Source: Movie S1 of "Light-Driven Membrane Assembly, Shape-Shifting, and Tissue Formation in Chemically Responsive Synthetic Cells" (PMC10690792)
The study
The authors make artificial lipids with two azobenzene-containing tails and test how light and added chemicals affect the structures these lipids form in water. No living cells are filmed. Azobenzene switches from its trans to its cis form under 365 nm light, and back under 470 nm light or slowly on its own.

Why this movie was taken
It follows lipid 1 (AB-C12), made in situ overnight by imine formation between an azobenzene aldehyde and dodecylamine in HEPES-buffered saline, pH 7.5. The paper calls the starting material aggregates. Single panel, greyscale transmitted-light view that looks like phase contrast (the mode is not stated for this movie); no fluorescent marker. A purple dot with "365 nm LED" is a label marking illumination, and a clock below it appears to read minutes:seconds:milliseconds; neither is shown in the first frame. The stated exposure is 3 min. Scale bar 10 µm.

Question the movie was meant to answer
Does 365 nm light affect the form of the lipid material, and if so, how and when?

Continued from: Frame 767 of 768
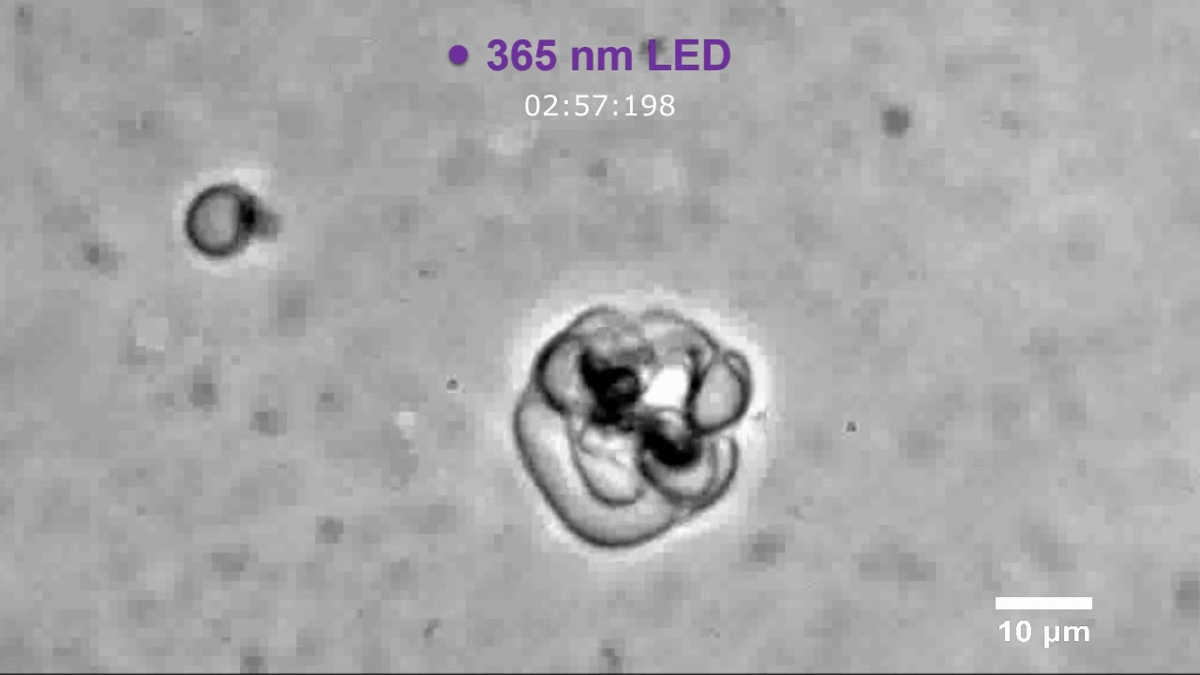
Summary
AB-C12 is a cell-free lipid whose two azobenzene tails probably stack tightly when trans, holding it in stiff, ragged aggregates. Before the LED label appears, these aggregates do not visibly change. In 365 nm light they hold their form for roughly 10-12 s, probably while cis tails accumulate. The lipid then softens: the small clump rounds up by 14-17 s, and the large aggregate draws in its lobes by 21 s. From about 23-26 s its margins open into pale, ring-like bodies while the whole stays compact. These become walled compartments by 36 s and large, thin-walled vesicles by 51 s. Water probably enters between loosened layers while the dense core supplies membrane. The vesicles then mainly remodel. Two vesicles in the smaller body fuse at about 93-95 s, leaving one vesicle with a dark cap; two lobes of the large assembly probably fuse at 101-107 s; and buds rise and sink back without release. At 177 s the vesicles remain attached to a persistent dark core, so conversion is incomplete.

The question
Yes: during 365 nm exposure, compact AB-C12 aggregates turn into clusters of vesicles. The lipid is unchanged before light (frames 91-103) and at 0.46 s (frame 105), contracts by 17.5 s (frame 169), begins opening at 25.6 s (frame 199), and has clear walls by 35.7-51 s (frames 237-295). Later frames, to 767, show remodelling. The movie answers clearly that the form changes and when. It answers how only partly: softening, swelling and membrane spreading from a core are visible, but cis content, bilayer structure and water entry are not measured. Two bodies responding within a few seconds of each other favour light as the trigger. However, the dark baseline is only 13 frames, about 3.5 s if filmed at the same rate and so shorter than the lag, and there is no matched dark or heating control. In other work, vesicles containing an azobenzene phospholipid bud and take their buds back under UV light, while vesicles without azobenzene do not respond (PMC10625111), which fits an azobenzene effect rather than light alone.

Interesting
The lipid contracts before it swells, and the two overlap. The outline shrinks from about 29 to 19-20 µm by 35-41 s, although the margins open from 23 s, and it widens only afterwards. Softening may let interfacial tension gather the material before hydration separates its layers. I am fairly sure of the sequence, less of the cause. Varying light intensity while tracking cis fraction by absorbance and fluidity with a suitable membrane probe would test whether each step needs a threshold cis fraction.

The dense core persists to 177 s, and its dark area stops falling after about 45 s, even though vesicles keep changing. It may be shaded, tightly multilayered or limited by the cis-trans balance under 365 nm light. Persistence is clear; the reason is not. Longer or brighter exposure, different aggregate sizes and cryo-electron microscopy could separate these explanations.

Some neighbouring vesicles fuse (93-95 s in the smaller body, probably 101-107 s in the large assembly), yet others stay separate and buds return to their parent. Membrane tension or connecting necks may decide the outcome. I am fairly confident of the first fusion, where the dividing wall breaks while the total outline area is kept, and moderately confident of the second, since an inner arc later reappears. Confocal imaging with a membrane dye, lumen-dye mixing and osmotic changes would test it, provided imaging light does not switch the azobenzene.

